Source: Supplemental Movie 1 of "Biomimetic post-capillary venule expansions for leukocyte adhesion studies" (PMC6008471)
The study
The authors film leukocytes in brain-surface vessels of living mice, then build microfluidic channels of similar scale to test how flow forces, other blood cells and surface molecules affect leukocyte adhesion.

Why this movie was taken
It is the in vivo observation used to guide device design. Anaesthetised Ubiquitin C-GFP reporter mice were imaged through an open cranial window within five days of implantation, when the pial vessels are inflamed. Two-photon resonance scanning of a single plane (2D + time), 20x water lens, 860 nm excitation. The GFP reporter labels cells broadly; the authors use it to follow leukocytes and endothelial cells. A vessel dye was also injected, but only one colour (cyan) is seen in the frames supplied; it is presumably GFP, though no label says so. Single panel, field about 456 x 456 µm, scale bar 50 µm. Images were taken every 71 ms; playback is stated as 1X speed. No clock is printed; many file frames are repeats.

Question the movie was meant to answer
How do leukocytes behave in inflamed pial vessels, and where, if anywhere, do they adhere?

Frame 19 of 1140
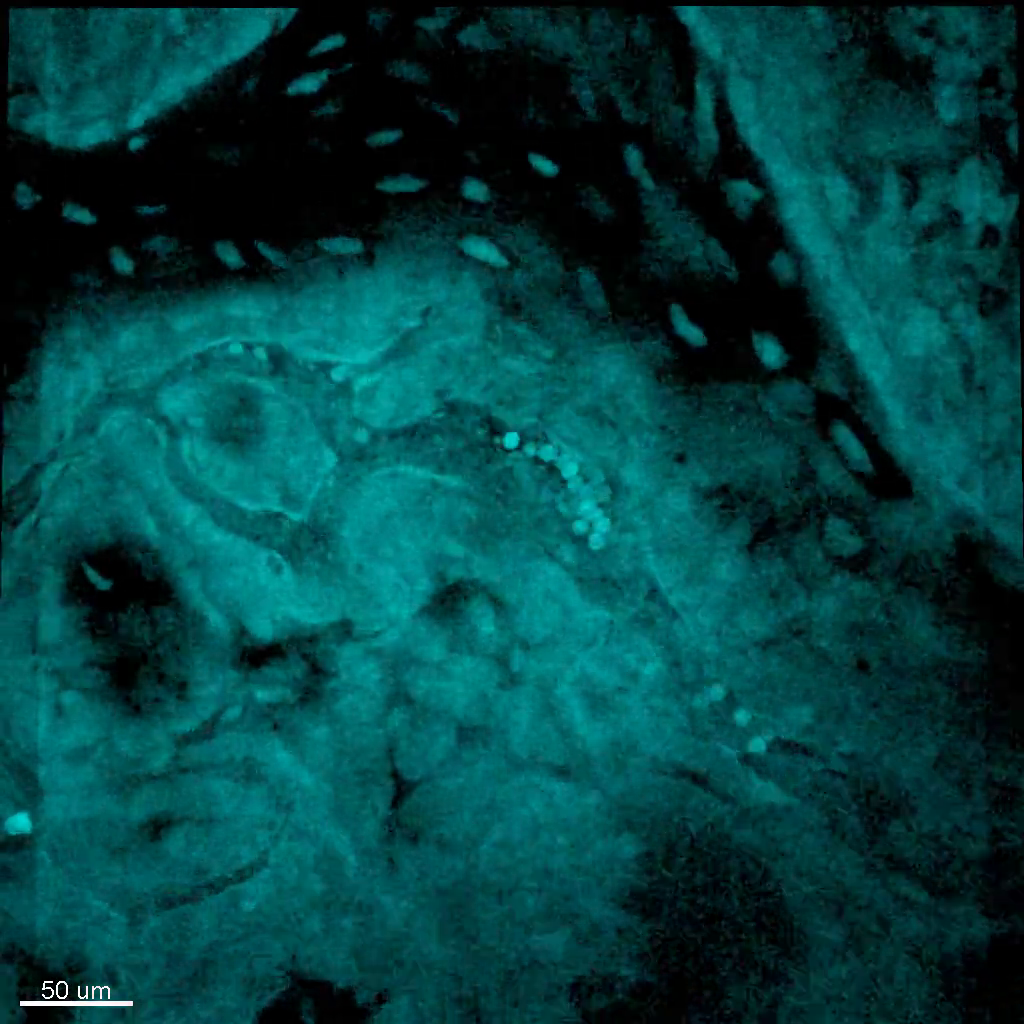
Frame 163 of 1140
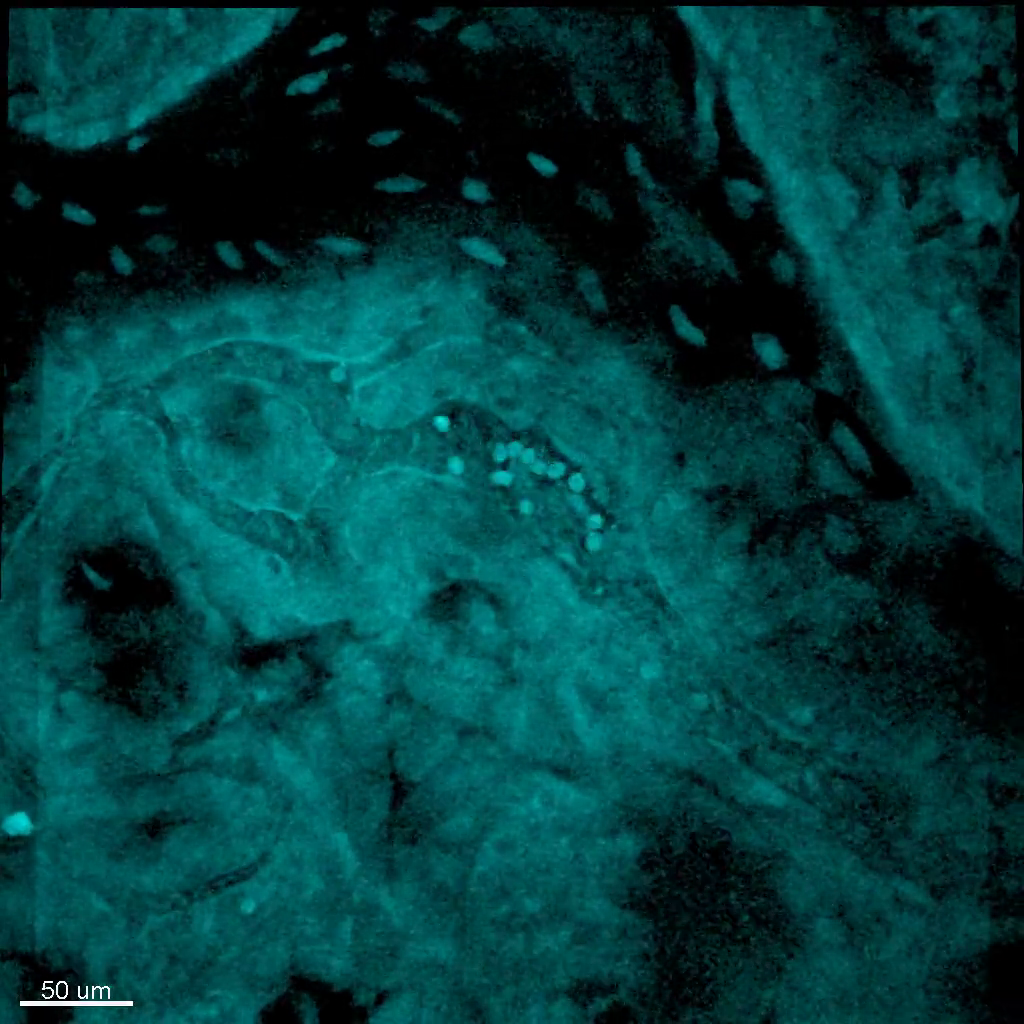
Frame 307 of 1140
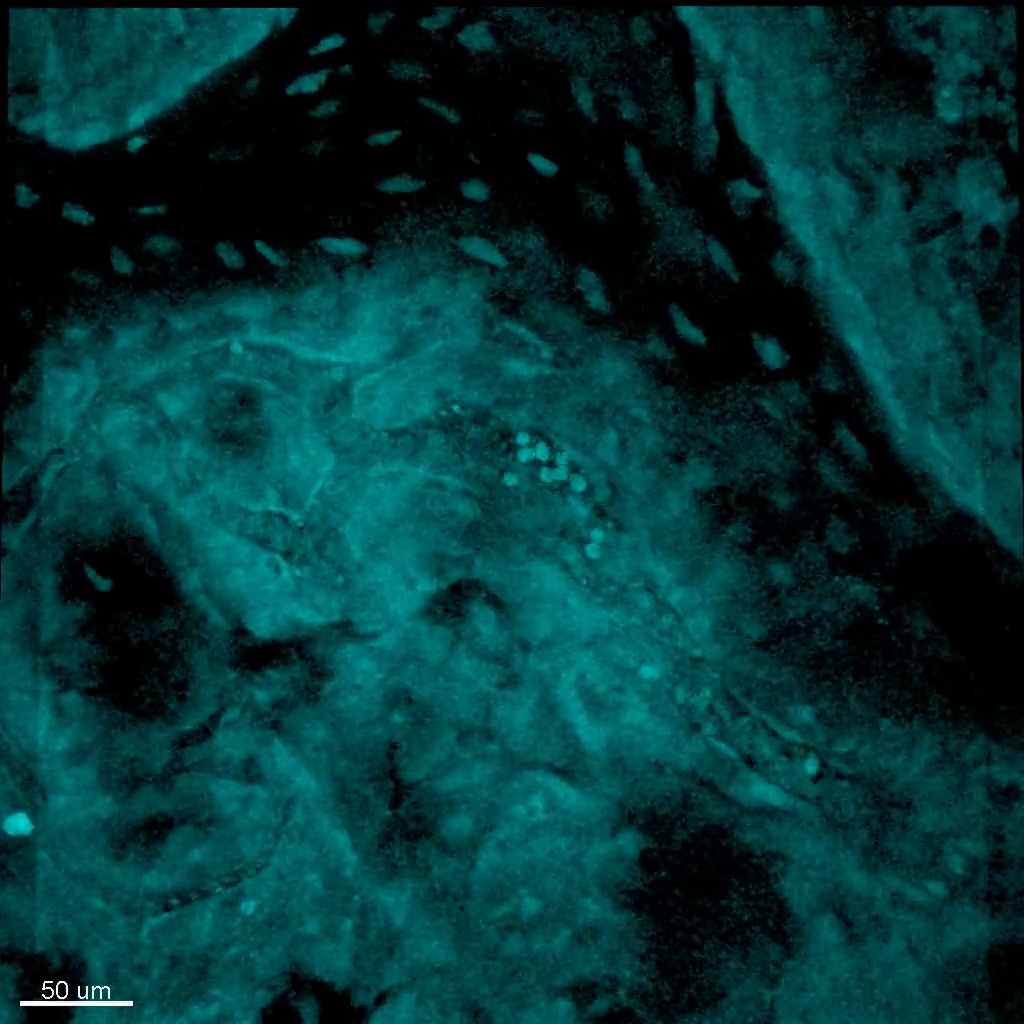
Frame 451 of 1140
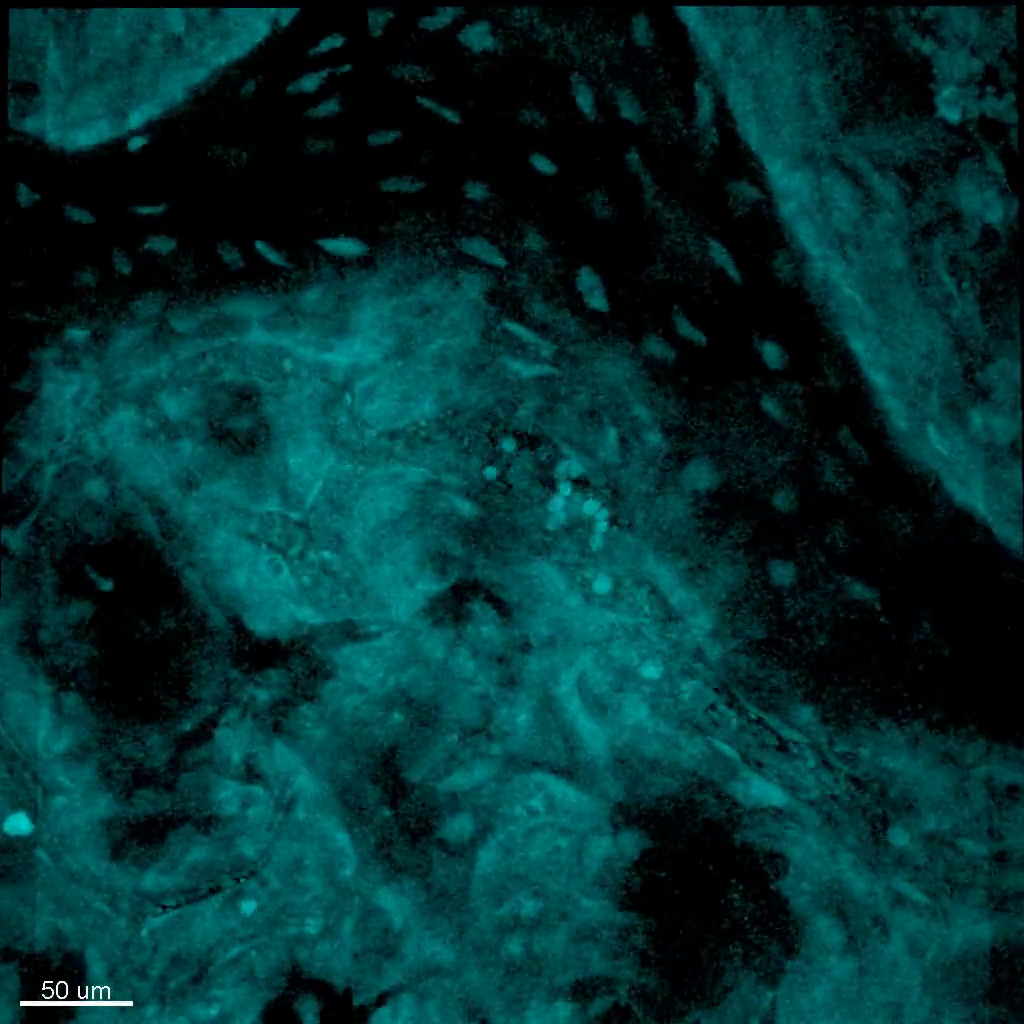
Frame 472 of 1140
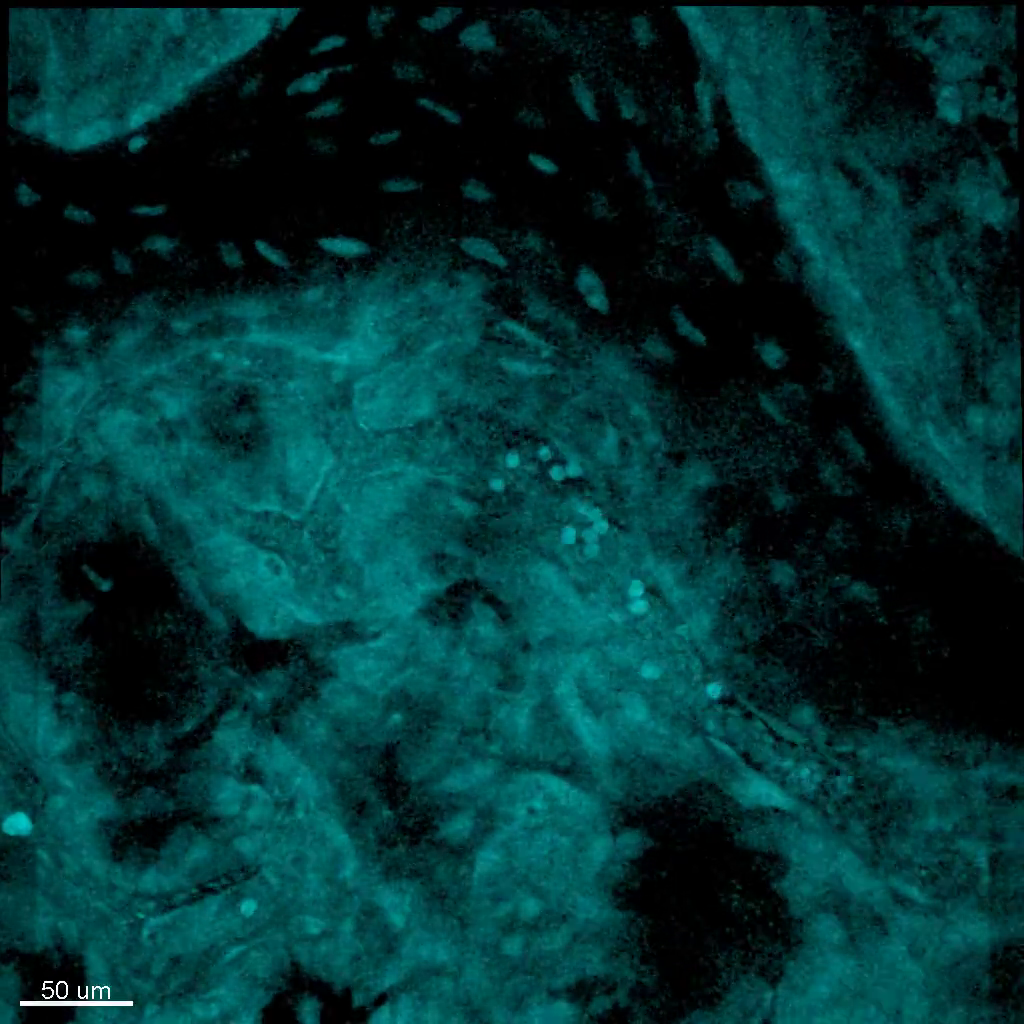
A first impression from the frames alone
The vessel holds far more bright cells than normal blood would supply. Many sampled images show roughly 5-12 rounded GFP-bright cells in about 60 µm of a 40 µm wide lumen. Blood with a few thousand leukocytes per µl would give less than one cell in that whole volume, and less again in a thin optical section. Only a few wall-held cells last for seconds, so adhesion alone does not obviously explain the enrichment. Downstream cells, often one or two per image, also look too frequent if all move near 1 mm/s. Possible causes are many cells moving well below blood speed, leukocyte-rich streams shed from upstream, leukocytosis after surgery, or some bright cells not being leukocytes. The notes describe crowding but never compare it with expected blood counts.

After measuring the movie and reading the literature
Leukocyte-crowded "pial" vessel may lie in skull bone
In this one movie a small vessel holds more bright white-cell-like cells than ordinary blood should supply, strongly where they slow down in a wide bend and more modestly where they stream freely, and the tissue around it looks like skull bone rather than brain surface.

What cannot be tested comes first. There is no blood count, red-cell speed, imaging depth, leukocyte marker or bone signal, and only one vessel in one movie. The cause of the excess is therefore untested.

The crowding itself is real. In the bend all 493 in-focus frames hold at least one bright cell and 484 hold two or more; the mean is 5.5, where blood at 10,000 leukocytes/ul would give about 0.6 even if the entire lumen were imaged. Matched tissue gives 0.07. Frames are distinct and drift is negligible.

Most of the bend's extra crowding is slow movement. It is 3.4 times denser per micrometre than the downstream vessel, about 30% of its cells barely shift between frames, and chains hold for up to about two seconds. This is the transient adhesion the source paper reports.

The first reader's point partly survives downstream, where cells move at about 1 mm/s. The mean is 2.24 cells in 135 um, or 1.28 with a strict threshold, against 0.42 expected. Upstream it is 0.47, or 0.37 strict, against 0.13. Rolling in the bend cannot explain a dense stream arriving upstream. But when clusters are merged only 39-45% have a verified fast partner in the next frame, and linking gives only 3 cells/s. Counting only verified fast cells implies about 14,000/ul, close to what mild leukocytosis or slight lag behind the blood would produce. The moving excess therefore lies between about 1.4 and 5 times a high-normal count.

A second clue is the setting. Forty-six detected lens-shaped GFP bodies, 14 by 7 um and about 20 um apart, lie in a near-black matrix with sharp edges beside cavities. They look like osteocytes in bone. During a focus jump bodies in dark tissue rise from 49 to 78 and the bend darkens from 92 to 39 grey levels, but near the bend bodies rise only from 9 to 12. So a bone field is likely; bone directly over this vessel is less certain. The paper calls the vessels pial, and Fig 1a, the only in vivo figure, shows the same setting.

Skull marrow can supply meningeal leukocytes, but no cell was seen entering from marrow, and this vessel is faster than published calvarial sinusoids. Trauma-inflamed pial venules also gain rolling and adherent cells, so crowding alone does not point to marrow.

Verdict: excess confirmed; bend explained by rolling; a modest moving excess likely but soft; marrow origin possible only. A same-mouse blood count, red-cell line scans, a depth stack and second-harmonic imaging would decide.

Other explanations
Percentages are chances that each contributes materially; they overlap.
Slow rolling and retention alone explaining everything (about 20%). For: explains the bend. Against: upstream and downstream moving cells also exceed expectation; bend counts by fifths (5.8, 5.4, 4.6, 4.6, 5.6) show no net run-down that could feed the stream.
Cells lagging blood (margination), so tube density exceeds systemic count (about 45%). For: needs only a two- to four-fold speed gap, or none if the 14,000/ul floor is right and counts are high-normal. Against: they already move about 1 mm/s; blood speed unmeasured.
Leukocytosis after surgery (about 40%). For: window within five days; upstream arrivals are Poisson (Fano 1.0). Against: no blood count given.
Marrow supply (about 25%). For: apparent bone setting. Against: cells enter from the field edge; no local release seen; speed 0.6-1 mm/s exceeds published calvarial sinusoids at 0.1-0.3 mm/s.
Some bright cells not leukocytes (about 10%). For: no marker, small FWHM. Against: rounded, rolling and chain-forming.
Over-counting or artefact as the full account (about 10%). For: more than half of downstream clusters lack a verified fast partner. Against: tissue control near zero, strict threshold keeps the excess.

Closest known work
Nearest: the source, PMC6008471 (opened): same vessel, same adhesion foci. New here: cell density and speed, comparison with expected blood count, and the likely bone setting.
PMC3610295 (opened): pial venules after brain trauma, 8.1 rolling cells per 100 um per min in sham, 25.7 after trauma, adherent 17.5; same behaviour, different lesion, no comparison with blood count.
PMC7156750 (opened): calvarial marrow sinusoids 14-28 um wide at 0.1-0.3 mm/s; same calibre, slower flow, no endogenous leukocyte density in passages read.
PMC5655444 (opened): osteocytes imaged in live mouse calvaria, including GFP mice; relevant to the bone reading only.
PMC11197483 (review, opened): skull marrow supplies meningeal leukocytes through channels; no vessel density.
PMC2212465: recalled lead, not available.

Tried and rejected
Detector without background subtraction marked fixed bodies. A full-field run ran out of memory. Assignment linking sat near its shuffled level (upstream 213 against about 194) and is only a floor. Unmerged pair counts (about 65% with a forward partner) were inflated by cells moving in clusters; merging lowered this to 39-45%, so the earlier 10-15 cells/s and 80,000/ul downstream upper bound are withdrawn. The claim that bone bodies cover the bend during the focus jump was narrowed (9 to 12). Persistence alone gave no clean dwell times. No open paper was found comparing local with systemic density or on UBC-GFP in red cells; blood-count figures were not found, so 5,000-10,000/ul is established knowledge.

